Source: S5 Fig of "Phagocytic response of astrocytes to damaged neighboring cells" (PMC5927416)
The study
The authors use a short-pulsed laser focused through a microscope to damage single neurons or astrocytes in culture, and film how neighbouring astrocytes behave afterwards.

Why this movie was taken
Most experiments kill a whole cell; this one tests a smaller injury, in which the laser severs a neuron's axon and separates its growth cone (the tip of the process) near an astrocyte. The cells are a mixed primary culture of neurons and astrocytes from embryonic day 12.5 CD1 mouse cortex, on Matrigel-coated glass at 37°C. Single-panel phase contrast through a 63x oil objective; no fluorescent marker. The matching figure places the astrocyte to the left of the process. The printed clock runs from 0 to 2 h 47 min over 168 frames, about 1 min per frame. Scale bar 10 µm. The exact cut position and its time on this clock are not stated, nor is which of the two lasers was used.

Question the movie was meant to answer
How does a nearby astrocyte behave when a single neuronal process is cut, and what becomes of the severed part?

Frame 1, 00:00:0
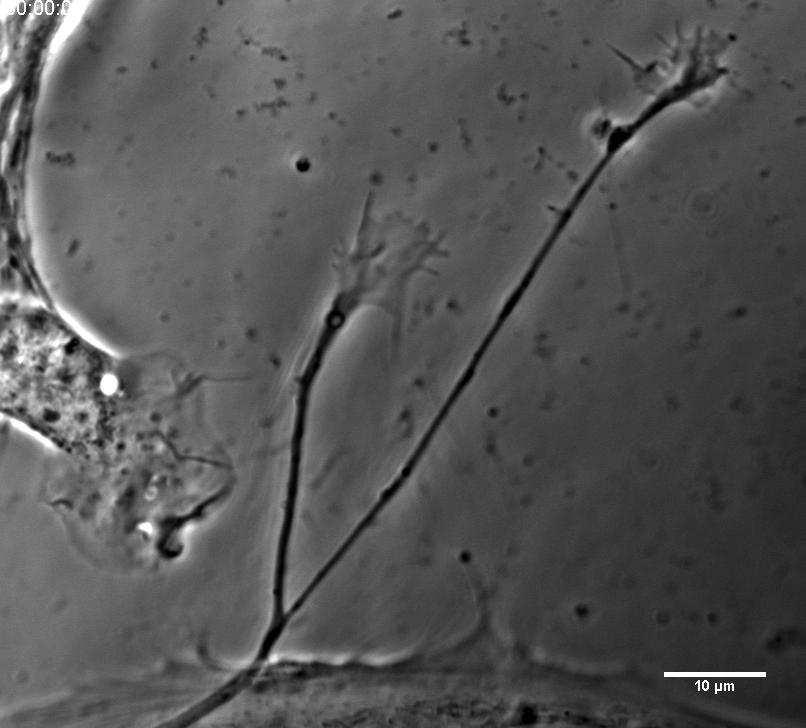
A neuron is extending a forked process beside an astrocyte, and both look alive and uncut. Each branch runs without a break from the fork to its own growth cone. In such processes, microtubules fill the shaft and carry organelles and membrane outward, while actin assembly pushes out the filopodia and thin veil at the tip. Both growth cones are spread with fine filopodia, as expected of tips that are exploring the substrate. The phase-dense swellings along the shafts are probably clustered organelles, and the ring at the neck of the nearer growth cone is probably a vacuole.

The astrocyte's granular, organelle-rich body gives way to a thin lamella with dark, folded ruffles, suggesting an actin-driven, motile edge. It ends only about 6 µm from the nearer branch, with no clear contact. A second flat cell, perhaps also glial, lies where the process enters the field.

Cutting a branch would deprive its tip of transport from the cell body and let calcium in through torn membrane. In other work, astrocytes engulf neuronal debris using receptors such as MEGF10 and MERTK. The experiment asks whether so small an injury draws this astrocyte in, and whether the severed piece survives, degenerates or is taken up. This frame serves as the baseline.

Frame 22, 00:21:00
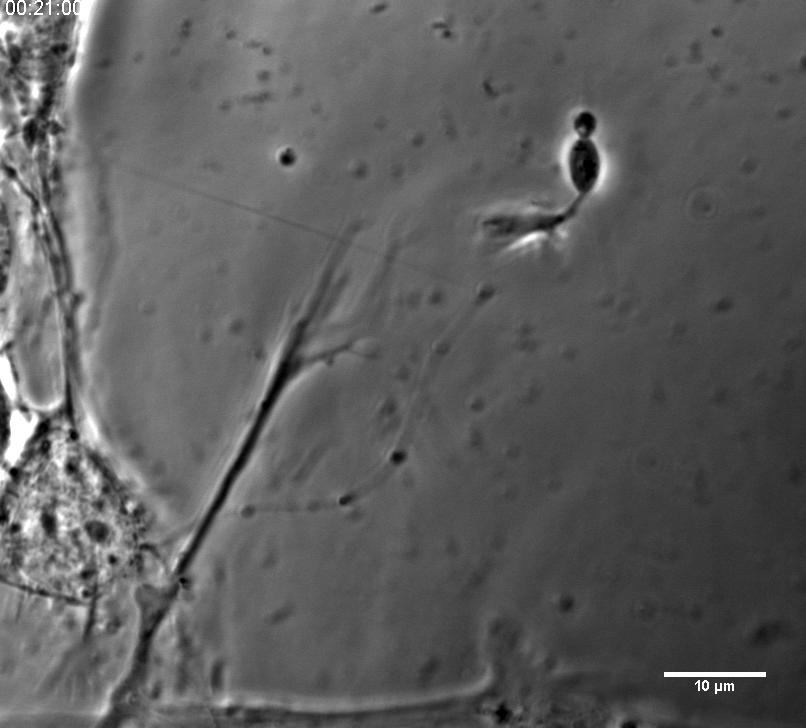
The far branch has been severed, and its growth cone survives as a separate, cell-body-less fragment. The branch is continuous through 6 min. At 7 min only a thin, beaded strand links the fork to the crumpled tip, and by 8 min a gap has opened, the strand lies slack and the tip is contracting. Lost axial tension, plus calcium-driven microtubule breakdown and actomyosin contraction, would probably do this. The fragment's thick, haloed body shows rounding, yet it keeps re-forming a fan with filopodia, so local actin and energy supplies still work. It has not visibly degenerated or been engulfed.

The intact branch keeps its growth cone and straightens as the old fork swings toward the astrocyte, about 5 µm within 3 min and 11 µm by 21 min, probably through released tension and perhaps astrocyte pulling. Astrocyte filopodia appear to reach this branch from about 7 min. The astrocyte's body now abuts the old fork, largely because the axon swung to it: its own advance toward the branch came by 6 min, before visible severing, and afterwards it slid alongside. Attraction to the injury is therefore not established.

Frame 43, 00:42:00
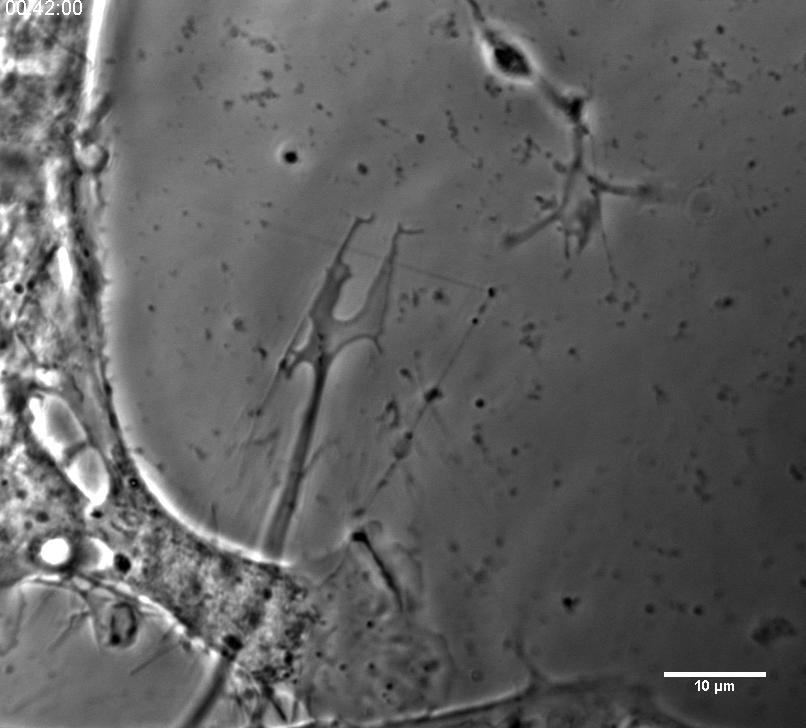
The astrocyte crosses the surviving axon and moves into the old fork region. Its thin lamella is clearly beyond the shaft by 24 min, though sharper focus may merely reveal earlier spreading. The granular body follows and bridges the axon by 42 min. This fits actin-driven protrusion, adhesion, then forward flow of cytoplasm. The crossing point shifts several micrometres with the advance and the shaft tilts, so the astrocyte probably pushes or drags it. The axon re-emerges on the other side and keeps a spread, forked growth cone, so it seems intact.

The lamella, with dark ruffles at its edge, also reaches the beaded remnant of the cut branch. The remnant straightens as its beads creep about 7 µm away from the astrocyte, toward a fixed far end, so the strand is probably shortening toward that anchor rather than being pulled by the astrocyte. No piece is visibly engulfed. Advance over the injury fits attraction, though ordinary spreading could explain it.

The severed tip's phase-dense body moves about 13 µm away from the cut, but a side knob stays near where it sat before the cut, so the fragment is tethered. Its protrusions change sides: arms reach back toward the cut until 27 min, only outward ones remain at 28–35, and a fan with filopodia faces back again by 42. It is motile but has no fixed polarity, perhaps because microtubule guidance is lost.

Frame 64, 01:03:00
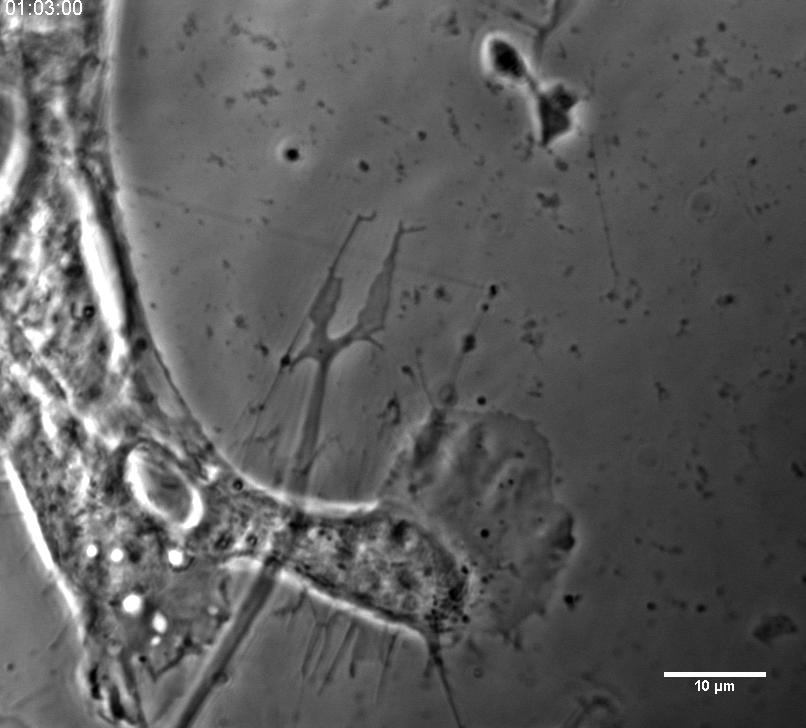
The astrocyte is now moving its bulk rather than just spreading. Its granular body pushes about 15 µm farther across the surviving axon, and retraction fibres trail from its lower flank, while the ruffling lamella fans up along the cut branch's track. Branched-actin protrusion in front and actomyosin contraction behind probably drive this.

The lamella overruns the near end of the remnant. The next beads creep about 6 µm farther from the astrocyte, so the strand is probably still shortening toward its far anchor, or being pushed. Uptake of the covered piece is possible but not visible.

The surviving axon can be traced through the astrocyte's body and keeps its forked growth cone. It seems unbroken but stalled, since its tips have not advanced.

The severed tip throws out a long process toward the injury at 46 min and another, toward the intact growth cone, at 48. Both are gone by 52 min, and shorter arms come and go between 56 and 62 around a compact, haloed dumbbell. Its protrusions are now brief and short, perhaps because membrane or adhesion is limiting, but it is neither fragmented nor reached by the astrocyte.

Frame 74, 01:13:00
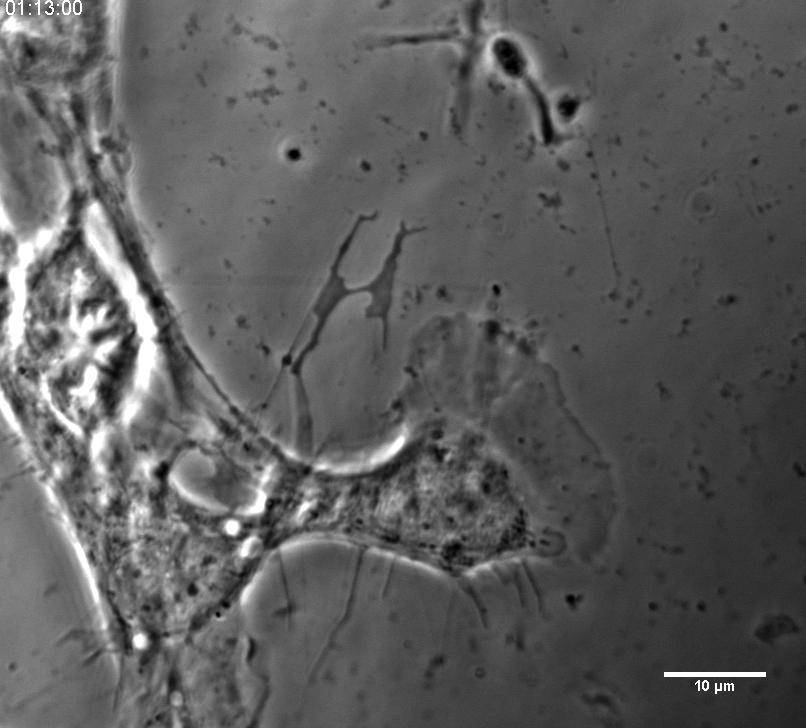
The astrocyte keeps extending over the injury, and its lamella spreads another 9 µm or so along the cut branch's track. Actin-driven protrusion leads and the granular cytoplasm follows about 8–12 µm behind. This front remains joined by a neck to the cell mass on the left, so it may be a thick process of a larger cell. Material in that mass also shifts toward the neck, perhaps the soma following.

Of the remnant, the nearer bead moves toward the farther one as the lamella arrives and now lies just inside its edge, still visible. This fits pushing or shortening; uptake is not visible.

The surviving axon is displaced toward the left-hand cell mass. Its two tips stay anchored while the shaft swings sideways, the fork narrows and its webbing thins, suggesting lateral drag. Its proximal shaft becomes obscured beside a spreading veil, so continuity is now uncertain.

The severed tip extends an arm of about 15 µm at 70 min and loses it within minutes; others now appear at its opposite end. The fragment remains strongly motile but unpolarised.

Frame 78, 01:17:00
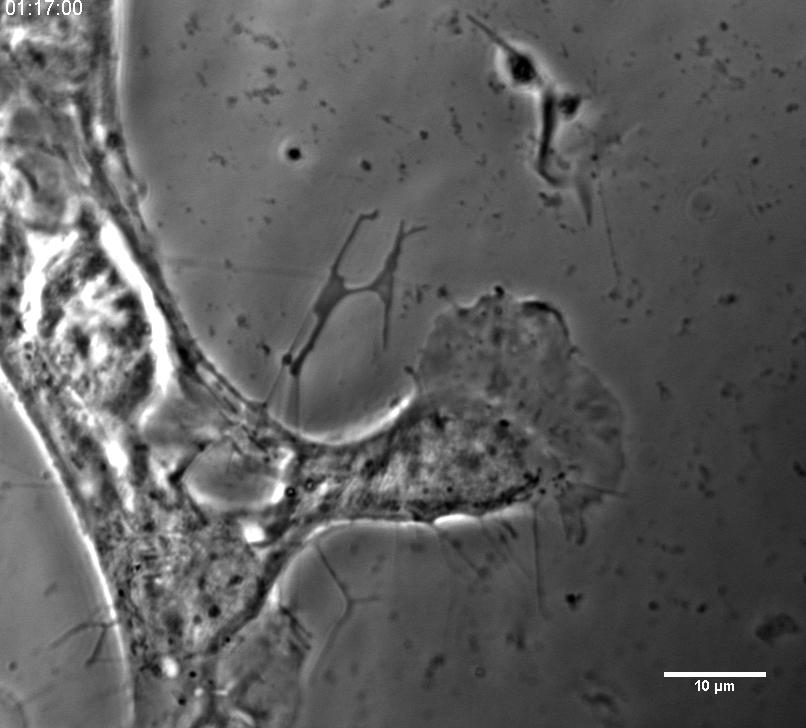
The astrocyte is hauling its rear forward while its front slows. The lamella gains only about 2 µm, with dark ruffles curling at its edge. The granular process flattens, its lower flank retreats by up to 5 µm and fibres stay stretched to old adhesions. The left-hand mass also shifts about 2 µm toward the neck, supporting my guess that the soma follows, probably through actomyosin contraction and adhesion release.

The lamella reaches the remnant's farther bead by 74 min, and this bead barely moves. The nearer one stays visible through the lamella and drifts about 1 µm back toward the granular cytoplasm, so it is being carried with the membrane or drawn inward. Phase contrast cannot separate covering from uptake.

The surviving axon's fork and tips hold still, so the sideways drag has paused, though the astrocyte covers slightly more of its shaft.

The severed tip withdraws its far arms by 75 min, then extends new processes toward the injury and a spike opposite. Roughly 10 µm now separates it from the lamella, but its frequent reversals make directed attraction uncertain.

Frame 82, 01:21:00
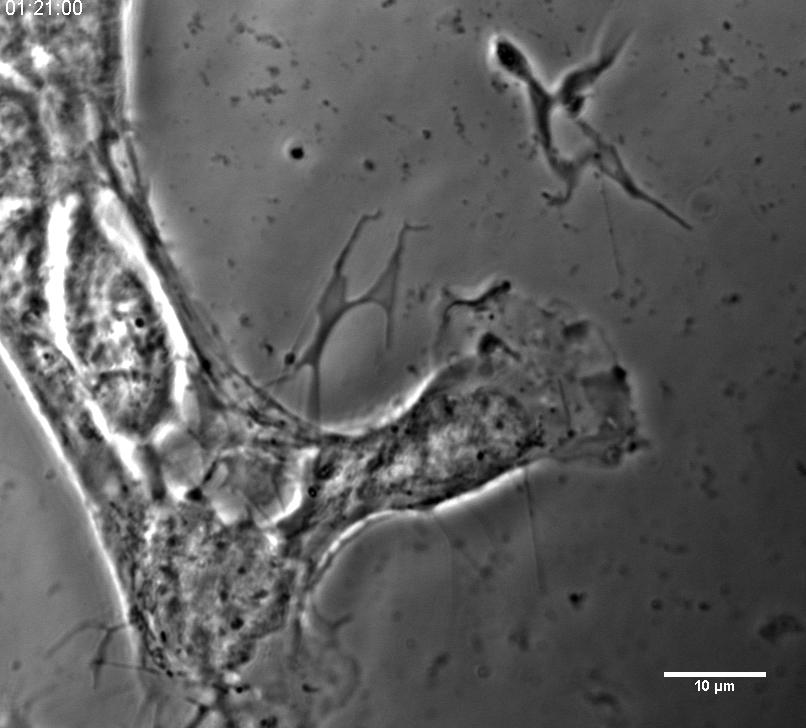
The astrocyte is bringing its bulk forward while its leading edge folds rather than advancing. The lamella is smooth at 78 min, but a dark fold edges it at 79 and ruffles curl along its margin by 81, with no more than about 1 µm gained toward the severed tip. Actin assembly probably continues, but weakly adhered membrane lifts and folds back. One dense spot inside it is the remnant's nearer bead, traceable to 80 min and now about 2 µm farther in than when first covered; other patches are probably ruffles. Inward transport fits retrograde flow or uptake, and neither is proven. Behind, the process's lower flank retreats up to about 4 µm, fewer retraction fibres remain distinct, and the large body in the left-hand mass shifts 2–3 µm toward the neck. This strengthens the case for contractile rear-following.

The surviving axon's shaft now moves about 2 µm toward the advancing process, leaving a bead behind while its tips hold. The sideways drag has thus reversed, probably because adhesion carries the shaft with the neck.

The severed tip extends an arm at 78 min, withdraws it by 79 and throws out two long ones by 81, one away from the astrocyte and one obliquely past its front. It remains motile, unpolarised and uncontacted.

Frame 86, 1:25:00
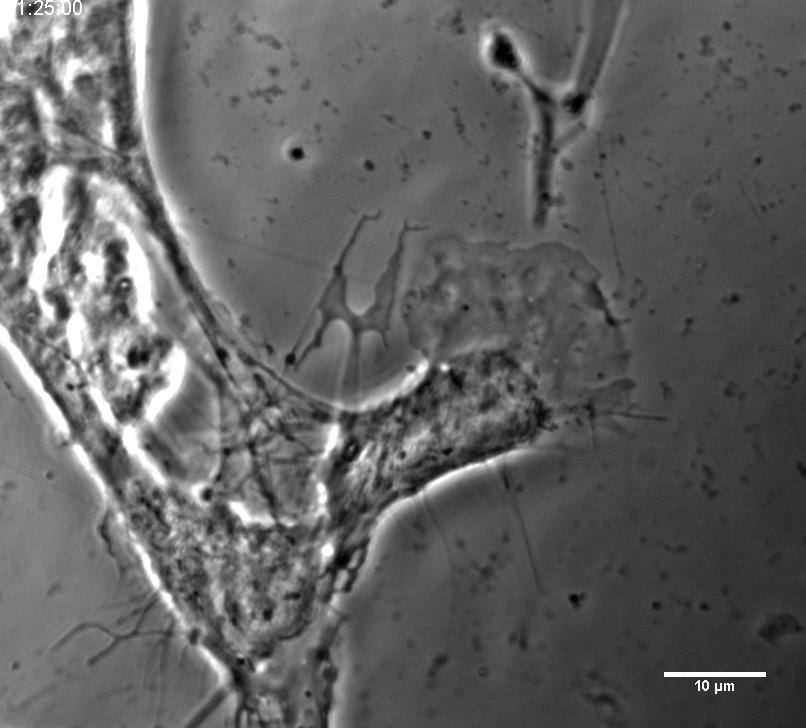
The astrocyte has returned to productive protrusion. Its curled ruffles flatten by 83 min into a thin, smooth fan, which gains 4–5 µm toward the severed tip and spreads sideways to the surviving axon's nearer growth-cone arm. Renewed adhesion probably lets actin assembly push the edge forward. The remnant's beads become untraceable by 84–85 min as the fan and advancing cytoplasm cover their place; whether they are beneath the cell or inside it cannot be told.

Behind, the outer margin of the left-hand mass retracts 3–4 µm toward the process, leaving stretched fibres, as expected of contractile rear-following. However, the large haloed body stays behind as a gap opens beside it, exposing fine strands; it may be a separate, thicker cell rather than the soma I suggested.

The surviving axon's shaft moves another 4 µm or so with the neck, deforming the fork while its tips hold.

The severed tip loses its oblique arm and sends one toward the astrocyte by 82 min. That arm then partly shortens as the lamella approaches. Only about 2 µm separates them, mostly through astrocyte advance, without visible contact.

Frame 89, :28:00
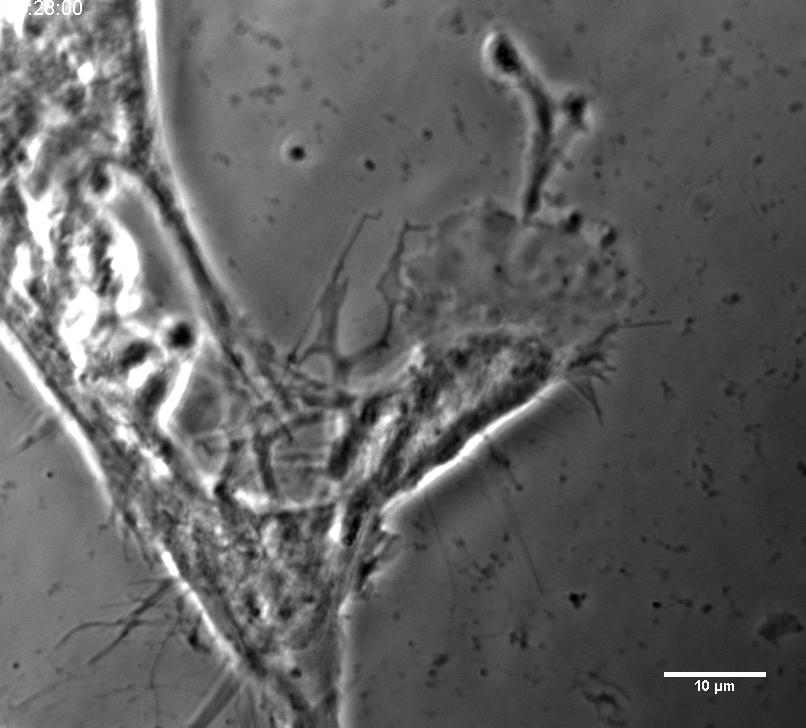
The astrocyte has reached the severed tip. Its lamella advances another 3-4 µm, closing the gap by 27 min past the hour, and at 28 min its margin meets and slightly overlaps the end of the tip's arm. The arm first shortens by 1–2 µm and then holds, so astrocyte protrusion did the closing. Phase contrast cannot show whether the membranes adhere or simply overlap, and nothing is engulfed. Small dark folds beside the contact are probably new ruffles.

The fragment stays motile: its long outward arm is gone by 26 min, and thin veils on its far side at 27 min vanish a minute later, while the arm facing the astrocyte thickens.

Behind the front, the granular process narrows as its lower flank retreats about 4-5 µm into a straight, taut edge, with a spiky corner still anchored. This fits actomyosin contraction. The surviving axon's fork is drawn about 4 µm toward the neck while its tips hold, so the drag continues. A thick, straight shaft now emerges from the trailing side of the mass and is probably the axon's proximal part, hidden since about 71 min.

The haloed body remains behind and a dark round knob appears beside it, perhaps a bleb.

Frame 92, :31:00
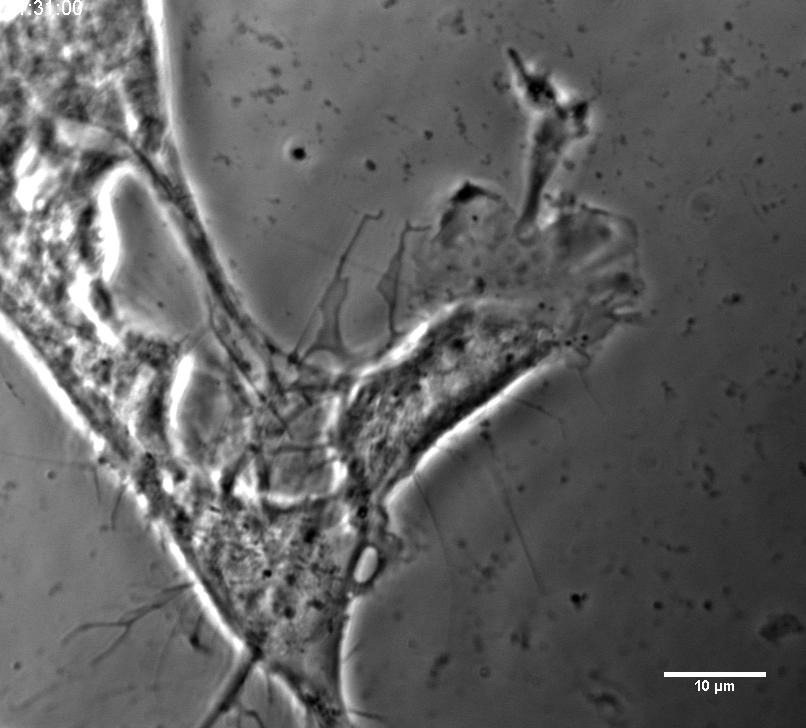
The astrocyte's front now surrounds the tip of the severed fragment's arm without visibly engulfing it. Two lamella lobes spread about 2 µm past the contact, one on each side, while the arm's end stays distinct about 1.5 µm inside the margin. A dark ruffle folds up on one lobe by 31 min. The spiky corner also spreads into smooth lamella, so actin-driven protrusion continues.

The fragment changes from 29 min: its rounded, haloed far end moves about 5 µm toward the contact, becoming angular and leaving a spike behind, as its shaft widens. Its own contraction against a held arm or astrocyte traction would fit, hinting at real adhesion rather than simple overlap.

The process's lower flank retreats another 2–3 µm. The haloed body draws back, widening its gap; its dark knob disappears within minutes, supporting a bleb. A ring at the neck's corner becomes a bright oval, perhaps a vacuole or gap.

The surviving axon keeps its tips anchored, but the nearer arm's link to the fork is no longer traceable, either covered or broken.

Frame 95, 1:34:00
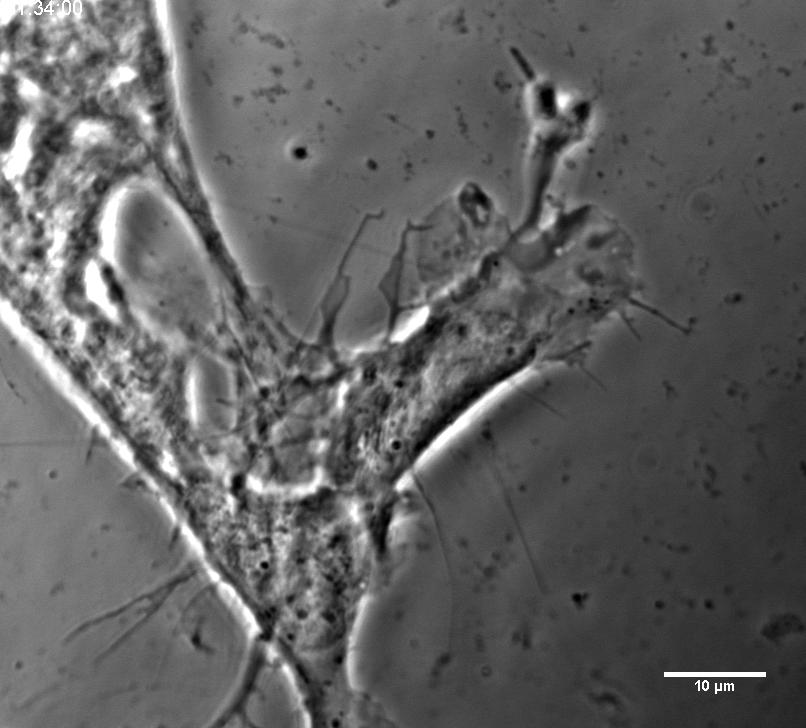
The astrocyte is moving its main cytoplasm up to the severed fragment rather than extending its edge. Granular cytoplasm flows about 5 µm into the thin lamella and reaches the contact by 34 min, while the outer margin hardly advances and throws up ruffles and a few filopodia. Behind, the lower flank retreats only 1–2 µm, so contraction may help push the contents forward.

At the contact, the embedded end of the fragment's arm becomes a round, smooth disc by 33 min and widens to about 4–5 µm by 34 min. This could be an astrocyte cup or vacuole forming around it, as in early phagocytosis or macropinocytosis, or the arm's own end swelling; phase contrast cannot decide. The rest of the fragment stays outside. Its far end rounds into bright, haloed beads beside the spike, suggesting contraction.

The smaller gap beside the neck shrinks as cytoplasm spreads into it. The corner's bright oval is gone by 32 min, replaced by a ruffle that then withdraws, favouring a transient gap over a vacuole. The surviving axon's tips hold as the astrocyte covers more of their bases.

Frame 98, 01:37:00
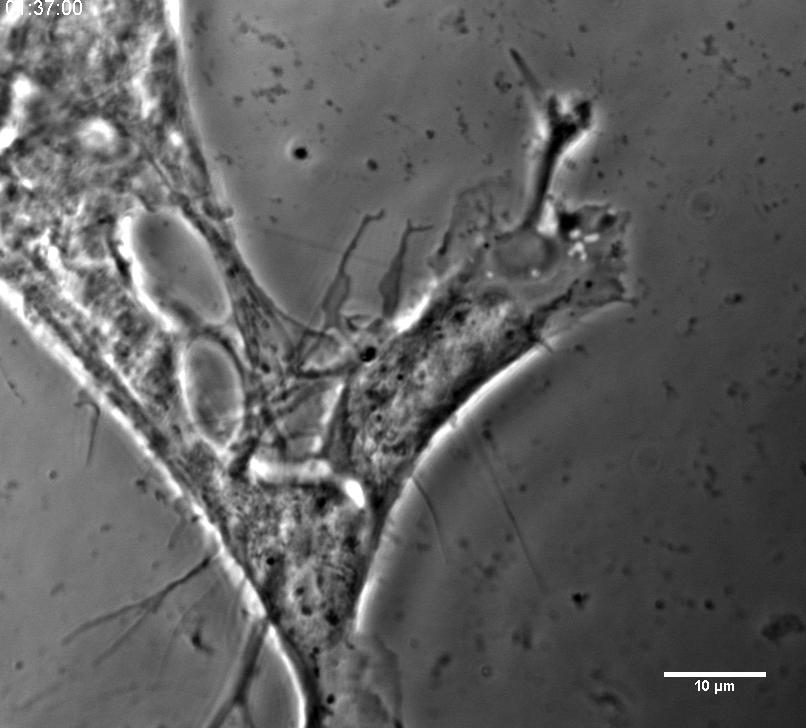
The astrocyte's front is probably internalising membrane and fluid where it holds the severed fragment. Its outer margin turns ragged, loses its long filopodium and withdraws 2–3 µm from the surviving axon's nearer arm. Small phase-bright vesicles appear in both lobes by 35 min, then cluster beside the contact, as expected if collapsing ruffles seal into macropinosomes. The disc at the fragment's embedded end widens to 5–6 µm, favouring an astrocyte vacuole or cup, although a swollen arm tip remains possible.

Most of the fragment stays outside, but its phase-dense body slides another 3–4 µm toward the contact and merges with the shaft by 36 min, while the side knob stays in place and a spike is left behind. The shaft darkens and narrows. Contraction toward a firmly held end would do this, as would astrocyte traction; it is not completed uptake.

Behind, the spiky corner ruffles at 35 min and releases, leaving a smooth, taut arc by 36 min, which fits adhesion loss under contractile tension. The left-hand mass moves 2–3 µm toward the neck and the larger gap shortens, so the rear is following again. The smaller gap reopens, so its closure was temporary. The surviving axon's tips hold.

